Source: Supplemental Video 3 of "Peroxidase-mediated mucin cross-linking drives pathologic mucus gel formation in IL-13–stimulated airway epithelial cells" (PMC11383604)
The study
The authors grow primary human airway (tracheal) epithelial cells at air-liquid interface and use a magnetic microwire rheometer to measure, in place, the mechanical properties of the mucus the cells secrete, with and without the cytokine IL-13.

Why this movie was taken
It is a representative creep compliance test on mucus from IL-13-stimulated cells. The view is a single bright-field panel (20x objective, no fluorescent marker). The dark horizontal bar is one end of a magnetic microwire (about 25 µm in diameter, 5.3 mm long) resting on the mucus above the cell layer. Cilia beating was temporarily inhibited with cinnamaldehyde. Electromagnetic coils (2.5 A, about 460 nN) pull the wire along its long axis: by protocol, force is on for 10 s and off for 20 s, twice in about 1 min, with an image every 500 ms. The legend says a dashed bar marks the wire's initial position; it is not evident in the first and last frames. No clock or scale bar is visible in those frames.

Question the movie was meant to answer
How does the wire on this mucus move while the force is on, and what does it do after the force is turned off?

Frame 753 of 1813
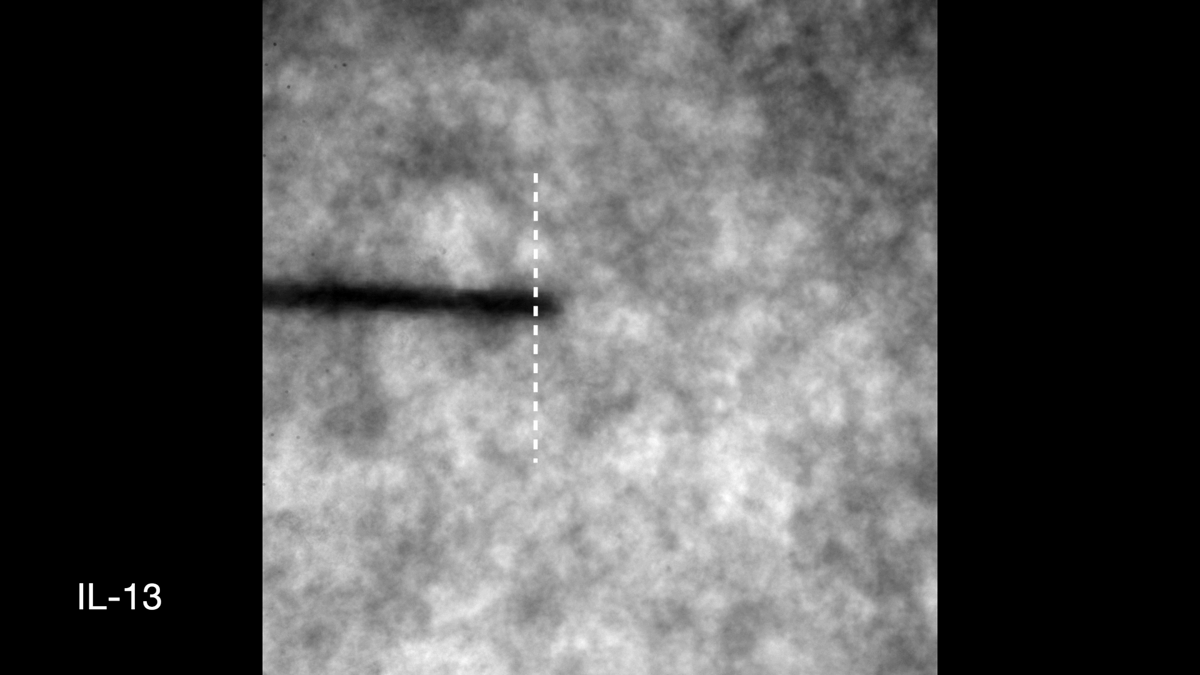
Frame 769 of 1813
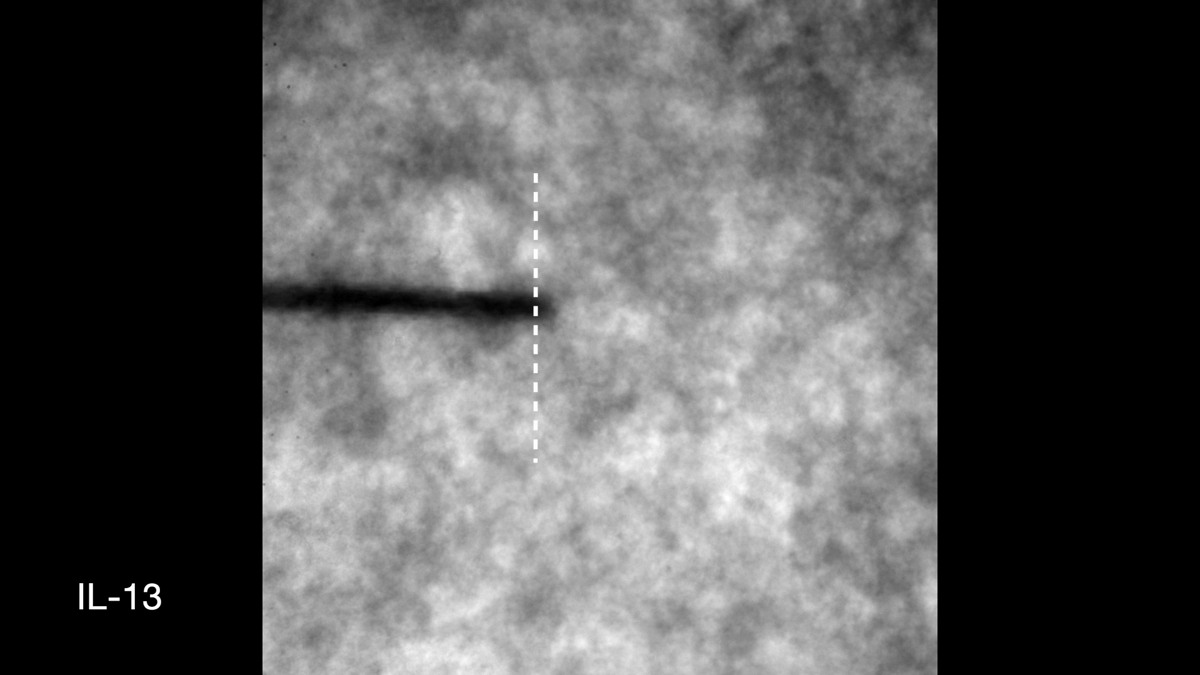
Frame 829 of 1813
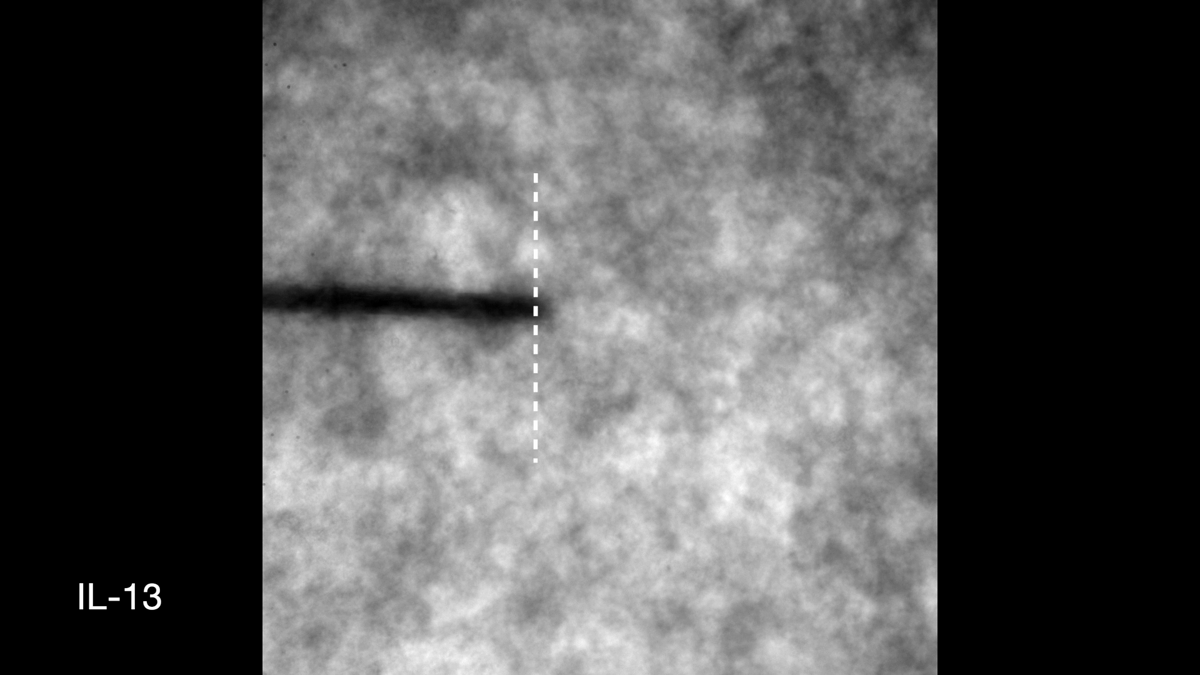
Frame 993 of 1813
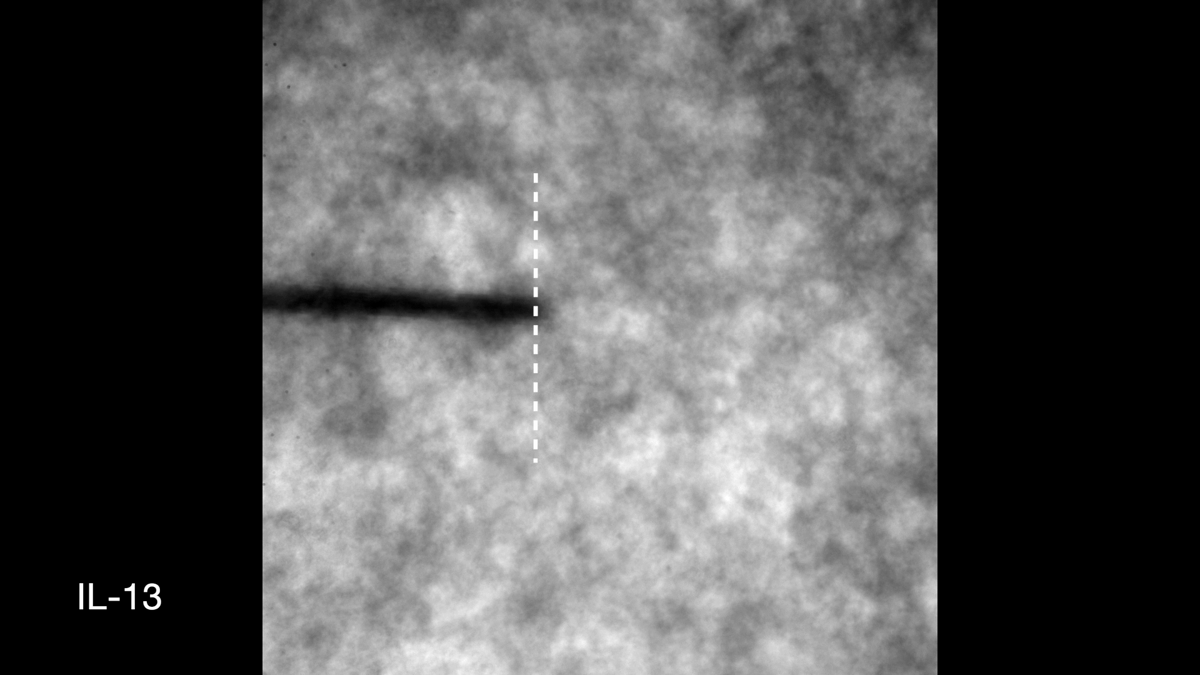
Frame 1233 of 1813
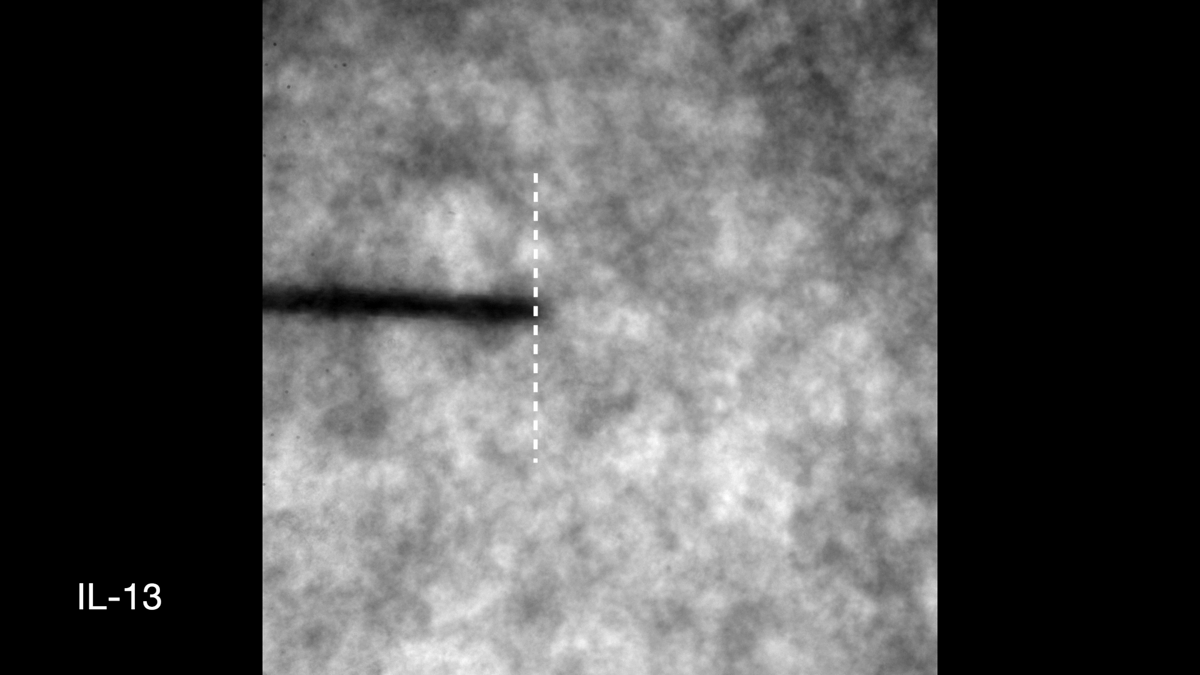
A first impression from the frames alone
The rest erases more displacement than the shape of the creep predicts. Seen: the wire is still advancing at about 0.4 to 0.5 µm/s when the first pull ends, yet after 20 s of rest it lies within about 0.3 µm of its start. Established: for a linear material under a constant-force pulse, the remainder equals creep at (10 s + t) minus creep at t. Inference: the measured creep slows roughly as 1/time, gaining about 3 µm per e-fold of time. If it continued that way, roughly 1.2 µm should remain after 20 s; about 0.3 µm does. The mucus may have a slowest relaxation near 10 s beyond which an anchored network stops creeping. Alternatively, recoil may be faster than creep (nonlinear), or a second restoring force, such as a meniscus around the wire or residual magnetization, may help return it. The notes call recovery complete but do not test whether creep and recoil belong to one linear material.

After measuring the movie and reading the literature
Excess wire recoil in IL-13 mucus not established
In the one movie of IL-13 mucus, a wire pulled across the gel springs almost all the way back, but one 10-second pull cannot show that it returns further than its outward creep predicts.

Tests that could not be run come first. The claim needs longer pulls, other currents, a record of force timing, and a viscous-fluid or residual-field control. None exists here. There is one IL-13 movie, and only one of its two pulls has a full rest.

The raw observation largely holds. At the end of the first pull the wire still advances by about 3% of its displacement per second. After 20 s about 1% of the axial displacement is left (-0.5 to 3.9% over all trackers). The background hardly moves. The wire also moves sideways by 5.5 pixels, and 6% of that remains, so recovery is close to complete, not complete.

The inference cannot be decided. A logarithm continued from the creep predicts 8–12% left. But 10 s of creep does not fix a logarithm. Sums of exponentials no slower than 5–8 s fit the axial creep about as well and leave 1–4%. For the cleaner sideways motion, spectra without that limit predict 5.6–6.0%, and 6.0% is seen. A gel that rearranges for several seconds and then stops is thus sufficient for the end point, and agrees with the paper's viscoelastic-solid reading. The stop itself is not seen.

Several measurements go against a simple linear gel. In the three free-form axial trackers, 15–18% is left after 5 s, where the bounded creep fits predict 20–25%. I checked the trackers on an artificial, exactly linear movement: brightness thresholds distort it, but the free-form fit keeps its shape. In the real movie, early axial recoil leads creep by 5–12% of peak on the first pull in 4 of 4 image-model trackers. Force timing is known only to half a second. With the largest offset, a lead survives in 2–3 of 4 trackers on pull 1, in none on pull 2, and never sideways. The second pull is also 2–6.5% larger than the first in every tracker, where a linear gel would give the same or less. Coil force was not recorded, so this is not proof of softening.

Neither control movie repeats the finding. In movie 2 the wire keeps 36%, more than the logarithm predicts; in movie 1 creep saturates and about 2% is left. Recoil never leads creep in them. In both the wire clearly rotates, so magnetic torque is a real complication.

The paper reports near-complete recoil, plots it too coarsely for this test, and supports linearity with a sweep up to 2 A, in what looks like control gel; this movie used 2.5 A. Network simulations already show creep ending in a plateau with full recovery. What is established is therefore ordinary; a faster-than-linear recoil remains possible, in this one movie only.

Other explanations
1. Axial recoil truly faster than creep (nonlinear gel or load softening), about 25%. For: early lead in 4 of 4 image-model trackers on pull 1, in trackers whose shape the positive control shows to be faithful; all five thresholds checked leave less at 5 s than the 8 s bounded creep fit predicts, except th95, which agrees; pull 2 larger. Against: within the possible 0.5 s timing error the lead survives in 2–3 of 4 trackers for pull 1 and none for pull 2; absent sideways (0 of 2); the lowest threshold (85) shows the opposite sign.

2. Extra restoring force: meniscus, residual magnetization or magnetic torque, about 15%. For: Methods say surface tension supports the wire; wires swing sideways in all three movies and rotate clearly in both controls. Against: movie 2 keeps 36%, which excludes only a universal full return. Needs residual-field and viscous-fluid tests that cannot be run here.

3. Tracking artefact as the whole story, about 5%. For: blurred tip, overlaid bar, thresholds distort. Against: near-zero end point in nearly all trackers, stable background.

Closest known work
Nearest: PMC11383604 (source, opened). Same: near-complete recoil, solid-like reading. Differs: no test of recoil against creep, no mention of sideways motion in passages read. What is left as new is only the unexplained 2–6.5% larger second pull and a possible early axial lead, in one movie.

PMC13430415 (opened): simulated fibre networks creep as a power law or logarithm, reach a solid plateau and recover fully below a strain threshold. Same general behaviour; not mucus.

PMC4975472 (opened): human bronchial mucus fitted by five modes (0.009–49.7 s), linear and nonlinear data. Same multi-mode need; no IL-13 or creep recovery, and a 50 s mode is longer than my 5–10 s.

PMC9060506 (opened): CF pig mucus strands recoil near their start, stopped by a disulfide reducer. Same elastic recoil; different tissue and scale.

Searches 23–25, 29–32 and 40 found no creep-recoil superposition test in IL-13 mucus.

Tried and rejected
A free layered decomposition locked onto the dashed bar. Wire-interior registration cannot see axial motion. Thresholds 60–70 failed in baseline, and thresholds 105–135 distort a known linear movement, so they are not used for waveform. My earlier statement that the axial lead's sign merely depends on threshold was too dismissive: the positive control explains the threshold spread, and the shape-faithful trackers all show a positive lead at equal timing. A single Burgers fit to creep predicts 31–38% left, power laws 11–20%: extrapolation is model-dependent. Movie 1 tip tracking is noisy during rest.

